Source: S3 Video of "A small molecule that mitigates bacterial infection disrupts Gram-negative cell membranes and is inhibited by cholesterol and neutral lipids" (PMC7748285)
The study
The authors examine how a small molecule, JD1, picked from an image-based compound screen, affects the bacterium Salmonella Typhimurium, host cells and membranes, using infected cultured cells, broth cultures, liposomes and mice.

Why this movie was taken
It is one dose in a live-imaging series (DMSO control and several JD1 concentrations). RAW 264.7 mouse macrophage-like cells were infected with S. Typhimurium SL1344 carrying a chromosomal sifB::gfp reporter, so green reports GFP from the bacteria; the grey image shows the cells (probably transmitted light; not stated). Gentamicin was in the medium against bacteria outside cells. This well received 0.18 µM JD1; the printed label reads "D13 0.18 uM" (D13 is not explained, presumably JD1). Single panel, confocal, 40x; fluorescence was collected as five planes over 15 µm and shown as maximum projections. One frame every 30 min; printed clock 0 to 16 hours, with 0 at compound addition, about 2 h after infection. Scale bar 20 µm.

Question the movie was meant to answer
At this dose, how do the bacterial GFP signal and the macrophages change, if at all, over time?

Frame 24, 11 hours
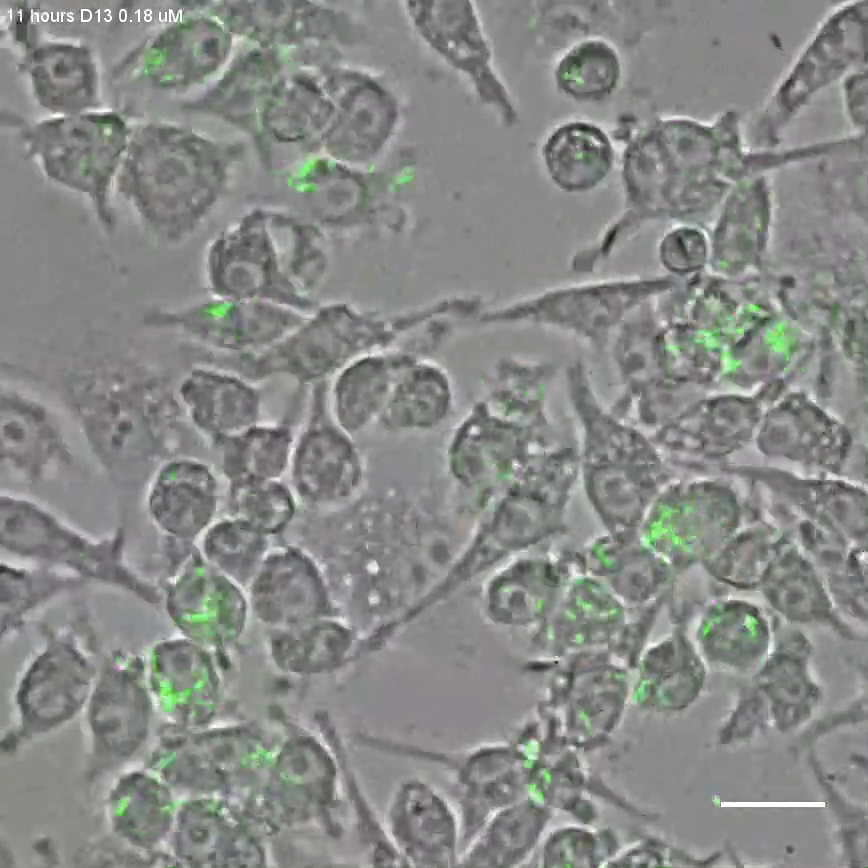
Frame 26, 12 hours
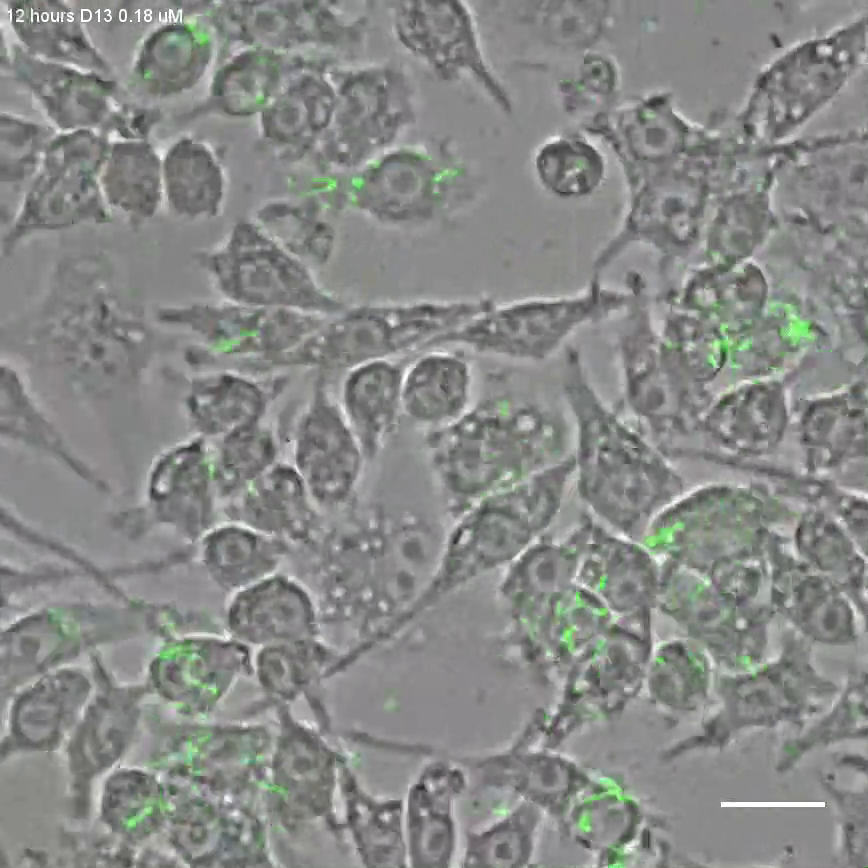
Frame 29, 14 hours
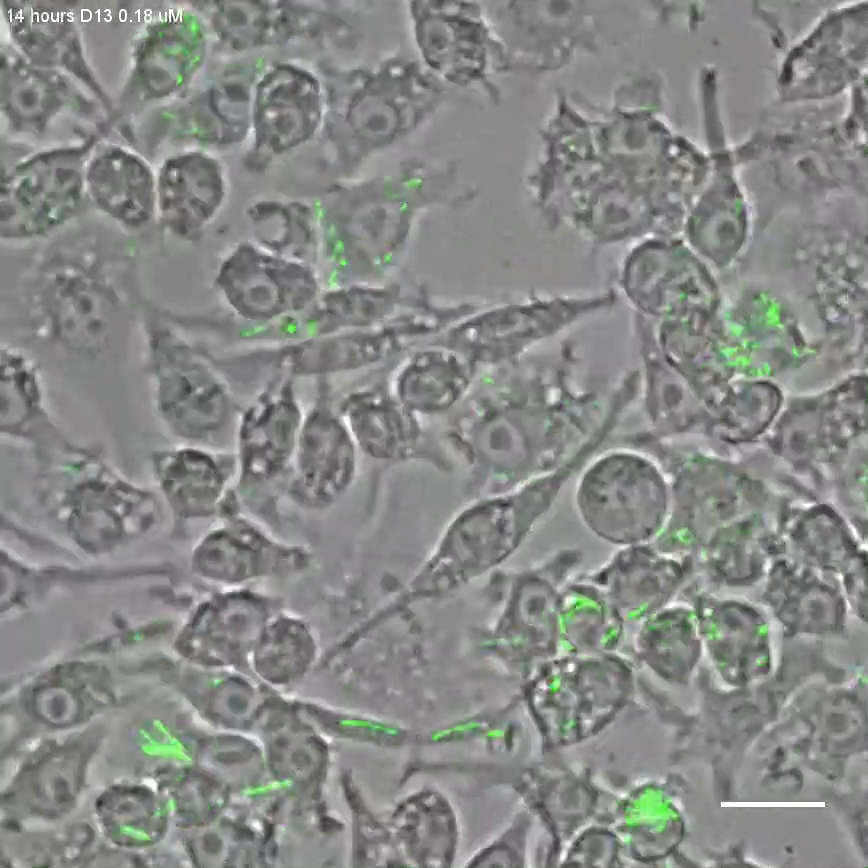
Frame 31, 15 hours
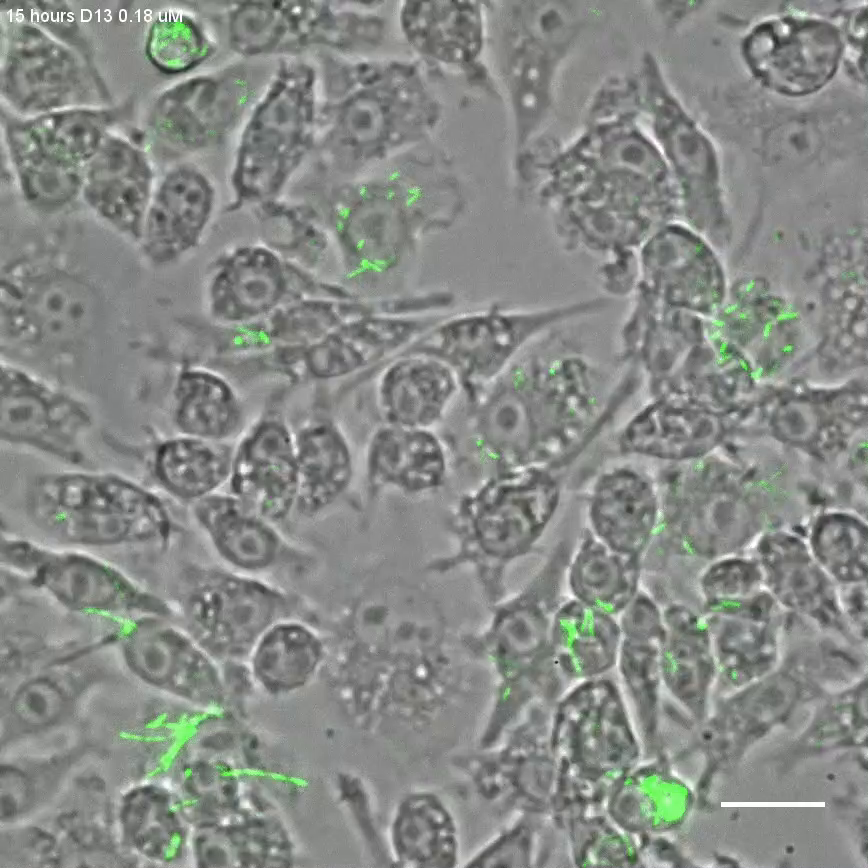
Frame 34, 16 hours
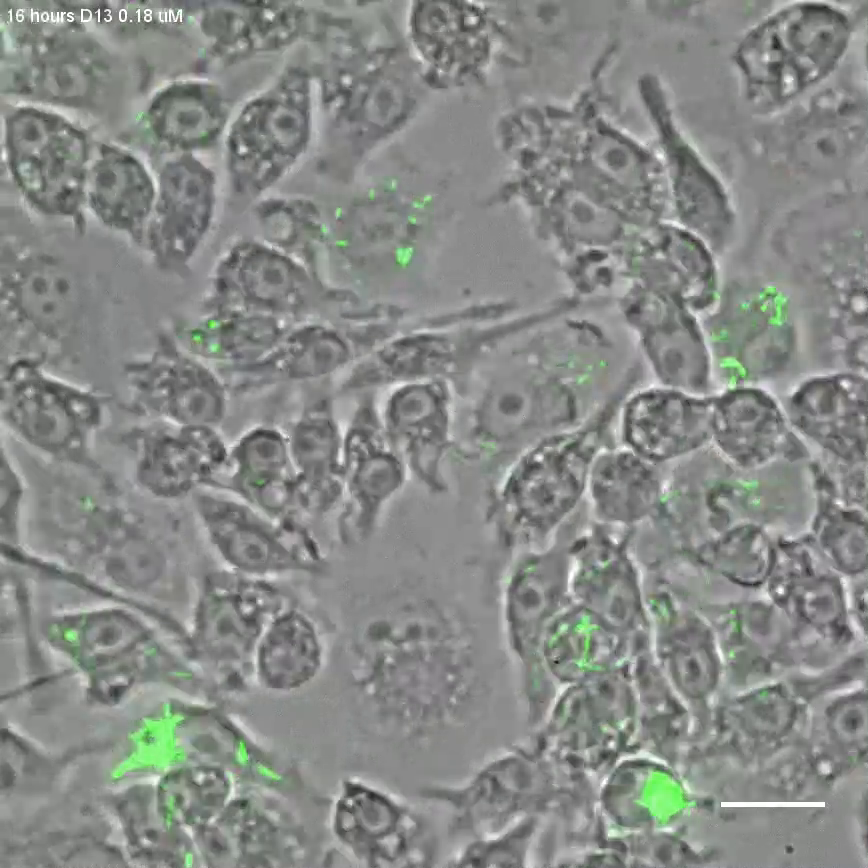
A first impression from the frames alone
A heavily loaded host appears to lose most bacterial GFP as it flattens, without an obvious immediate host death. This host carries a thick clump through frame 25. Over the next few frames the clump shrinks at one pole, and the cell becomes broad and very flat, with a clear nucleus, fine dim specks and perhaps a faint haze. Earlier dispersals in this cell kept bright rods and reversed, but this one does not recover. It could be bacterial killing or lysis in one host, GFP leaking into the cytoplasm, promoter shut-off, or transfer of the load to an overlying or daughter cell. It is the clearest candidate for local clearance at this low dose, and the notes do not follow it as such. Crowding makes identity uncertain.

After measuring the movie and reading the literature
One macrophage loses most of its Salmonella signal
One heavily infected macrophage lost about four fifths of its bright bacterial fluorescence within a few hours while spreading flat, with no visible sign of death; because one less heavily loaded cell in the drug-free control also lost its signal, the loss cannot be credited to the drug, and whether the bacteria died was not tested.

What could not be tested comes first: whether the bacteria died, whether GFP fell in living bacteria, and how often hosts do this with and without JD1. These movies carry one induced reporter in projected planes, and I counted no frequency.

The observation itself holds in the one host named. A rounded macrophage carries a thick clump of rods through frame 25. Over the next three frames the clump shrinks at one pole while the cell spreads into a thin sheet with a visible nucleus. Bright area falls from 1095 pixels to 246 by frame 28 and 184 at the end, summed bright signal falls 78%, and it does not recover. Dim rods remain at the rim.

How large the true loss is depends on background. Without a threshold it is 46% against a bacteria-free flat cell, or about 74% against empty ground. Spreading therefore exaggerates the drop. It is unlikely to be the whole story, because a neighbouring spread host keeps 74% of its bright area over the same period, although it dips to 58% at frame 28; another ends at 70% after a dip to 46%. The suspected haze is no stronger than uneven tint. The ring around the host does not gain as the clump goes, but it holds bright neighbours before and after, so a small transfer could be missed.

In the DMSO control, one oval macrophage drops from 428 bright pixels to 12 in one frame interval and stays at 4-132 for three hours. It then rounds up and appears to divide. It was picked by eye, carried less than half the peak signal of the S3 host, and its unthresholded fall is 40-58%. One 0.06 uM host also loses its load, but it divides midway. One drug-free host is enough to show that JD1 is not required for such a loss. It is not enough to say JD1 made no difference, nor that macrophages do this commonly. Nearby DMSO hosts fill with bacteria.

The source paper reports the population result: GFP and CFU reduced with dose, 'replication and/or survival' left joined. Single-cell studies already describe macrophages as unequal in permitting growth. What is left as new is a description of two hosts.

Best reading, at 45%: many of this host's bacteria were killed or decayed. Loss of sifB-driven GFP in living bacteria (25%) and optics (18%) remain serious rivals. A constitutive second colour with whole-volume imaging, and a blind count of hosts in DMSO and JD1, would decide it.

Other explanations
1. sifB promoter shut-off or GFP dilution in living bacteria, about 25%. For: remaining rods are dim (top-25 mean 130 to 77). Against: half the bright pixels go between f25 and f26, fast for stable GFP (established knowledge). Cannot be excluded with this reporter.
2. Spreading, focus or projection as the main cause, about 18%. For: bright loss 78% against 46% unthresholded, and the host widens as it dims; other hosts show dips. Against: a spread neighbour keeps 74% by f34; a DMSO host lost its rods while still thick.
3. Transfer, daughter cell or mistaken identity, about 10%. For: crowding, ring readings of 208-379 in f24-25 and 292 in f31. Against: the ring falls rather than rises during the loss (f26-29), and no division is seen in f25-28.
4. Visible GFP leak after lysis, about 2%. Haze does not rise and lies within background tint.
JD1-specific clearance is a question of cause within the best explanation. One DMSO host shows JD1 is not required for such a loss; it does not show that JD1 played no part here.

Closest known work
Nearest opened: PMC7748285 (source). Same cells, reporter, drug and movie; reports population GFP and CFU reduction with dose. Left as new: only the host-level description of one loss in S3 and one in DMSO.
PMC3427505 (opened, passages): SL1344 in RAW264.7 and BMDM at single-cell level; states bacteria may be killed or proliferate and macrophages are heterogeneous. It concerns infection and reinfection, not loss of an established load.
PMC13349091 (opened, passages): tracks bacterial area per macrophage to 16 h; many hosts do not support replication. Human cells, no JD1; loss of a heavy load is not singled out in passages read.
PMC6007937 (opened, passages): SAFIRE screen, same reporter, fixed end point and CFU.
PMC12782431 (abstract only, not opened): heterogeneous replication by fluorescence dilution.

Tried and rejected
Field-wide bleaching or a lasting focus loss: the whole-field total does not fall, though frame-to-frame focus flicker is real and other hosts dip. GFP leak: dim-pixel mean against a flat cell and empty ground, not supported. Transfer: surrounding ring, not supported but weak in this crowding. Uniqueness of this host: with two lower boxes of outgrowth left out, the rest of the S3 field falls from 714k (f19) to 295k (f34), so this is not an isolated decline; fixed boxes and cell movement make that figure rough, and it includes this host. Limits: manual outlines, ellipses for the DMSO and 0.06 uM hosts, compressed 8-bit overlays, one field per dose.

